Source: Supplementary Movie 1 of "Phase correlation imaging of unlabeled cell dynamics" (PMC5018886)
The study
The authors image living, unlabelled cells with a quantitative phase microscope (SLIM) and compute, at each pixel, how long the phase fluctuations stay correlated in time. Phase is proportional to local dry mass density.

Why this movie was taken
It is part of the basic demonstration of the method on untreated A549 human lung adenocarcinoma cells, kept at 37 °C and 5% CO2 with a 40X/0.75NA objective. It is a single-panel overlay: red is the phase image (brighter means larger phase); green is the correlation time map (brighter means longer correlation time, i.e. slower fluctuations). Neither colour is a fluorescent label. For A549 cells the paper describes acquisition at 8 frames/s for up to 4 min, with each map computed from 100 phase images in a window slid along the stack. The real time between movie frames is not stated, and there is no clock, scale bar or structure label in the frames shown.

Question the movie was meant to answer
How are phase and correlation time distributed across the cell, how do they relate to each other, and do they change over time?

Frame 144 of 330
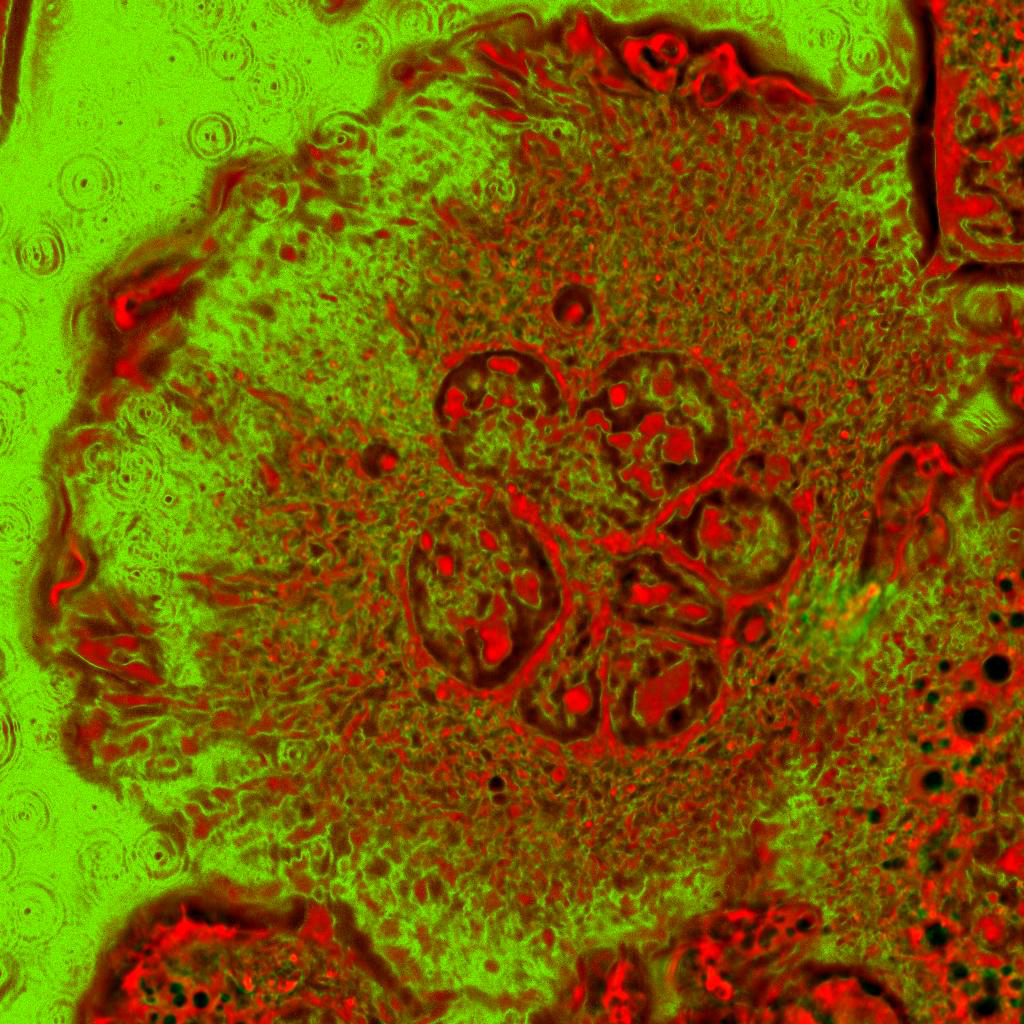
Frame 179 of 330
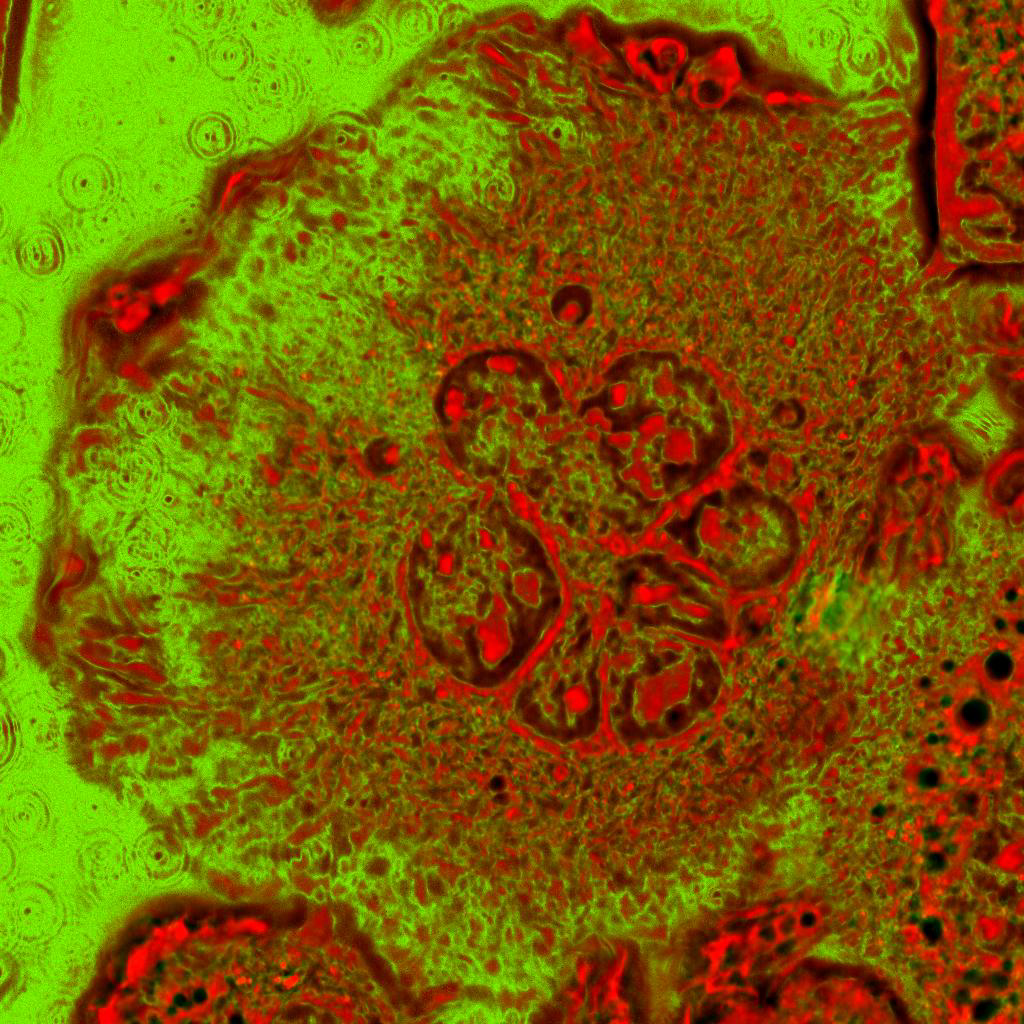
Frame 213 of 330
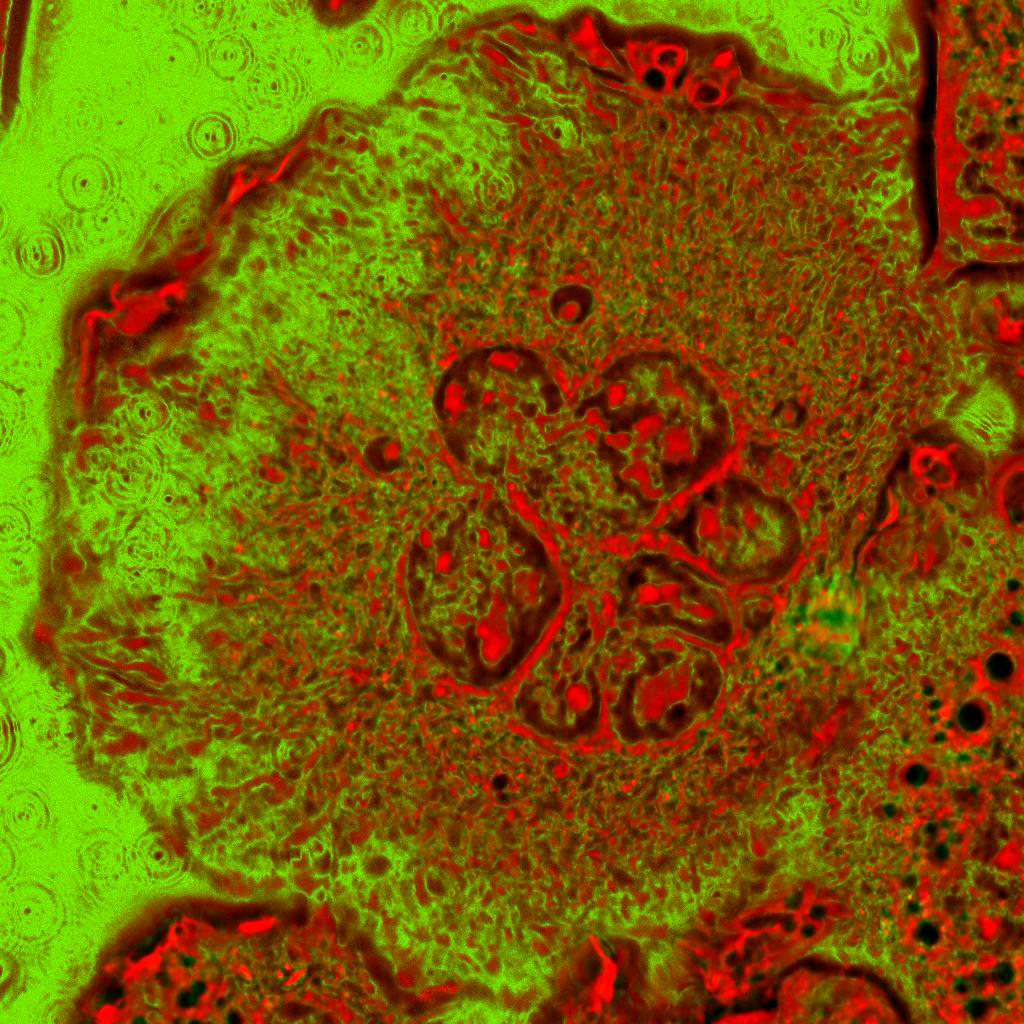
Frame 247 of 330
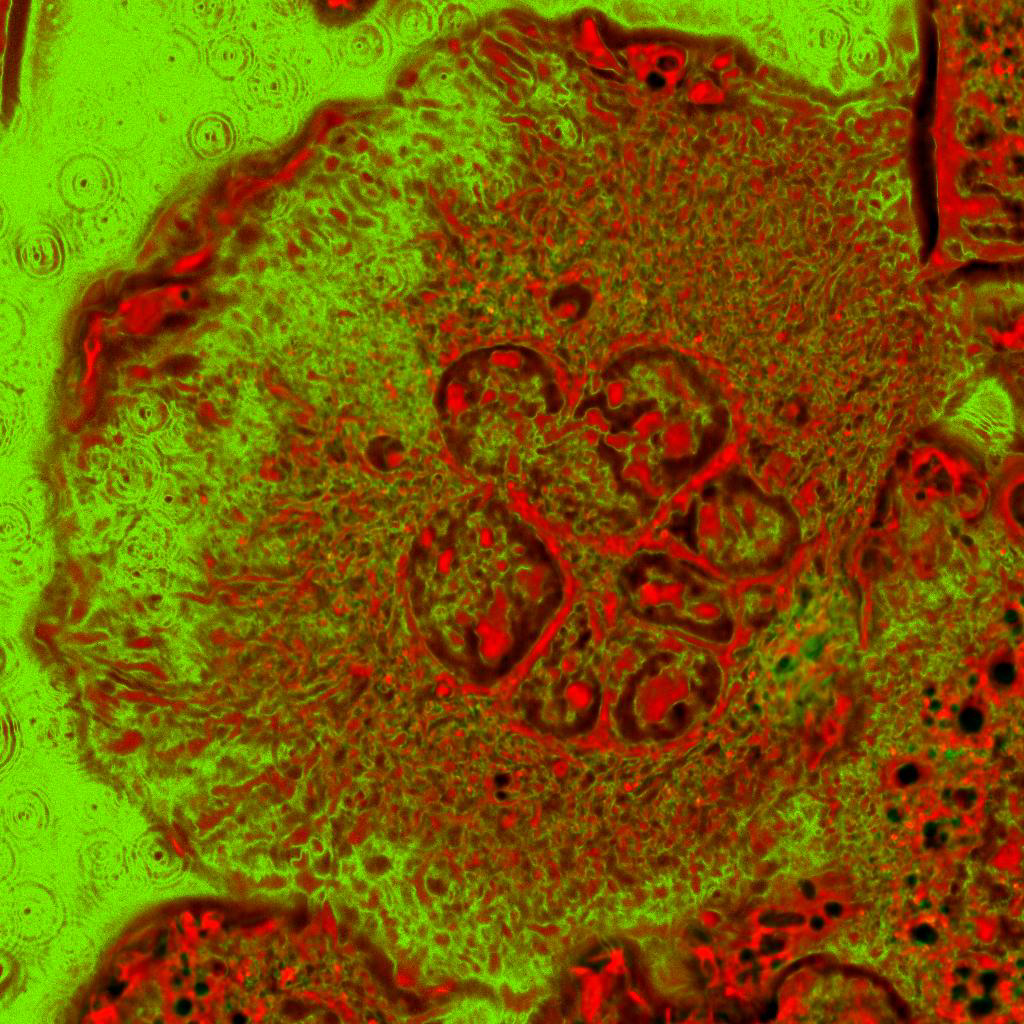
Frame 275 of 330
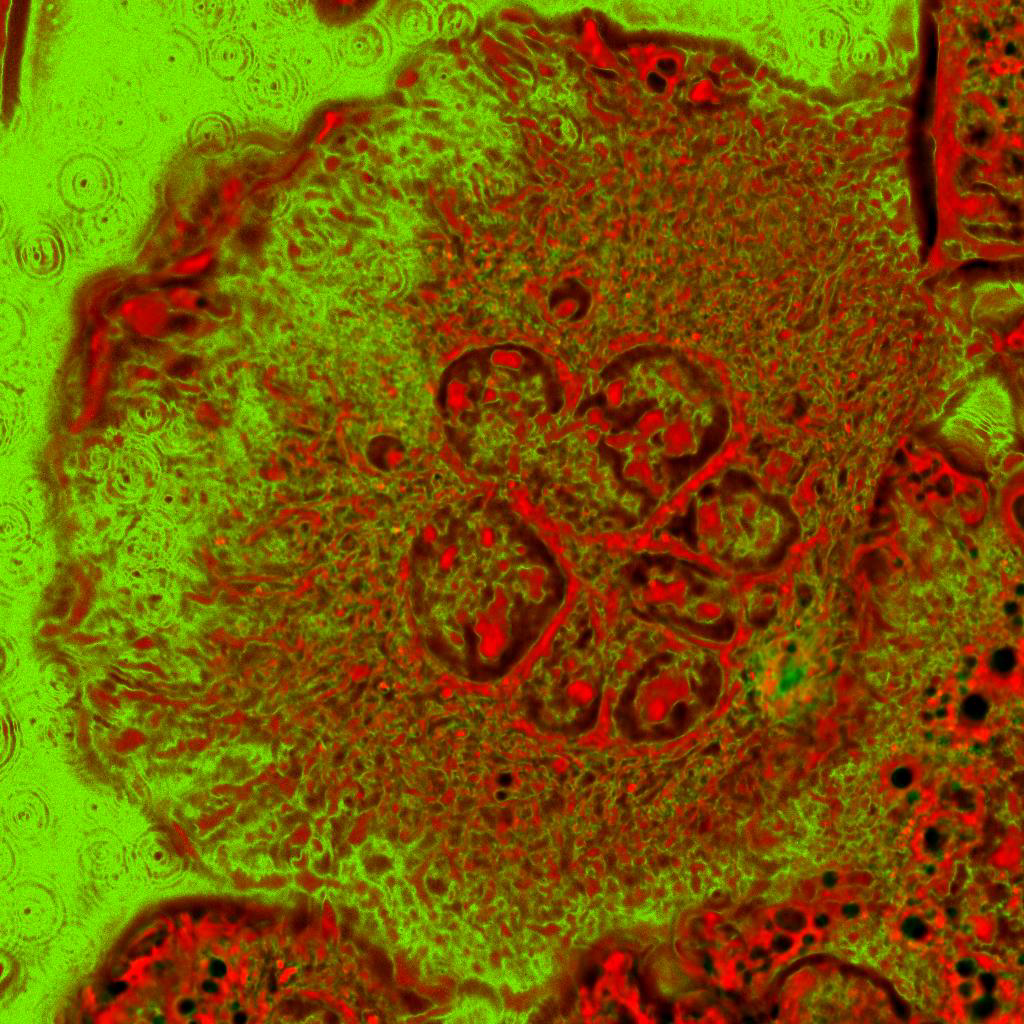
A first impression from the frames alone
Where ruffling dies, organelle-like threads reach toward the edge. Seen: the dense ruffle on this margin thins into streaks and disperses (about 179–247) while long radial threads become more conspicuous in the lamella behind it. At the side margin the reverse occurs late: as the new flap grows (275–330), a slow, organelle-poor patch becomes distinct just behind it. Inference: actin flow from active ruffles may exclude organelles and microtubules, and its loss may let them advance. This would also explain part of the local fall in correlation time.

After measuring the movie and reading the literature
Ruffle fades; link to organelle threads unproven
In one giant lung cancer cell a ruffle at the edge fades and organelle-like threads become denser, mainly in the patch beside it, but across eleven stretches of that cell's edge the proposed link appears in one way of measuring and disappears in another, and the green colour used as support runs opposite to its caption.

The reader proposed that when an edge ruffle dies, organelles advance into the space it had barred. Deciding this needs labels, perturbation and more cells; none is available. What follows is one cell, cut into eleven sectors that are not independent.

The dying ruffle is real. Its phase relief on the lower left margin falls from 13.6 to 3.9 and it breaks into radial streaks, without lateral drift or duplicated frames.

Threads also increase, but mainly beside it: just below the ruffle they go from about 0.06 of the area to 0.12-0.13 by frames 214-300. Directly behind it they stay flat through the claimed window and rise only after about frame 276. The organelle front comes closer to the edge in two neighbouring sectors, but recedes from it in the ruffle's own sector, where a kymograph shows it nearly fixed. Threads are faint and the effect size depends on the filter. Calling them mitochondria is inference from their wavy, networked form.

Does fading ruffling predict threads around the margin? The evidence divides. Measured relative to the moving edge, 8 of 11 sectors have the proposed negative sign, mean rho -0.25; a time-shift null gives P=0.002, the stricter sector permutation 0.056, and a sign test 0.23. Measured in a fixed part of the lamella, only 6 of 11 are negative and mean rho is 0.01. Ruffle falls were followed by thread gain in 6 of 10 sectors by the first measure (base rate 39%) and 5 of 10 by the second (base rate 57%). Movement of the edge may therefore account for much of the apparent relation; that is inference. Early-to-late changes are unrelated (rho -0.09) and no detrended lag exceeds its null, though weak coupling would often be missed. Two sectors plainly break the rule.

The correlation-time argument runs backwards. Fig S2 shows this cell: correlation time is shortest in background and clear lamella and long in ruffles, and the movie matches the bandwidth overlay S2d, not S2c; Movie 2 matches S1d. My recalculation agrees by 1/e time but not by the paper's second-moment definition, so this rests on the published panels. The bright 'slow' patch is then the fast, or noise-dominated, one, and it had cleared before the late flap grew.

The principle is known: actin flow corrals ER in T cells, and over-active edge actin is proposed to restrict microtubules in CYRI-B-null cells. I commit at about 60% to ordinary ruffle turnover beside largely separate organelle rearrangement, unmasking and edge movement. The coupling is not demonstrated, but a weak one is not excluded.

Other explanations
1) Ruffle actin or its retrograde flow holds organelles/microtubules back and its loss lets them advance: about 20%. For: edge-relative 8 of 11 sectors; 145-158 deg rise; inward ruffle motion of about 1 px per 9 frames at 158-172 deg; mechanism shown or proposed elsewhere. Against: fixed-band 6 of 11 and mean rho 0.01; null lag test; 2 counterexample sectors; mixed evidence on the front.
2) Threads are residual actin of the collapsing ruffle: about 10%; likely for part of r > 380 px. For: straight radial streaks continuous with the ruffle that wane with it. Against: threads at r 320-380 are wavy and join the perinuclear network.
3) Focus or flattening alters contrast: about 10%. For: fixed-band thread fraction rises early to late in several sectors, threads faint. Against: 220-230 deg edge-relative fraction falls 0.099 to 0.040. Not directly testable.

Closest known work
Nearest opened: PMC4956410 (passages read), T-cell synapse: calcium-dependent retrograde actin flow corrals ER tubules centrally; tubules move inward when flow resumes (6 of 6 cells). Same principle, with actin and ER labels and perturbation; differs in cell type and organelle. PMC12718634 (passages read): CYRI-B loss enlarges the microtubule-free leading-edge area; authors propose over-active actin restricts access; genetic, no ruffle-by-ruffle timing. PMC5018886 (opened): same data, ruffles as long-correlation-time regions, nothing on organelle advance. PMC3404095 (abstract only): Rac1 promotes microtubule growth in lamellipodia, the opposite direction. What would be left as new: a spontaneous, label-free, time-lagged ruffle-to-organelle relation; not established here. I did not find one, but searches cover only PMC titles and abstracts.

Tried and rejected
Correction to my first report: 8, not 7, of 11 sectors have raw rho of about -0.29 or below, and the claim of no coupling was too strong. Recomputed correlation time from the red channel (100-frame windows): 1/e time is negative against green (-0.30 to -0.40 movie 1; -0.30 to -0.36 movie 2), but the second-moment time, the paper's own definition, is weakly positive (0.05 to 0.11), which goes against the reversal; my windows may not match the authors' stack, and the published S1/S2 panels carry the polarity conclusion. Event tests using each sector's largest ruffle rise: thread loss above 10% in 4 of 9 (base 32%) edge-relative, 3 of 9 (base 25%) fixed band: slightly above base, not decisive. Lamella green correlates positively with ruffle in 8 of 11 sectors (mean rho 0.17, permutation upper tail 0.20). Movie 2 rejected as a thread test. Real time per frame is unknown, so no speeds are given.

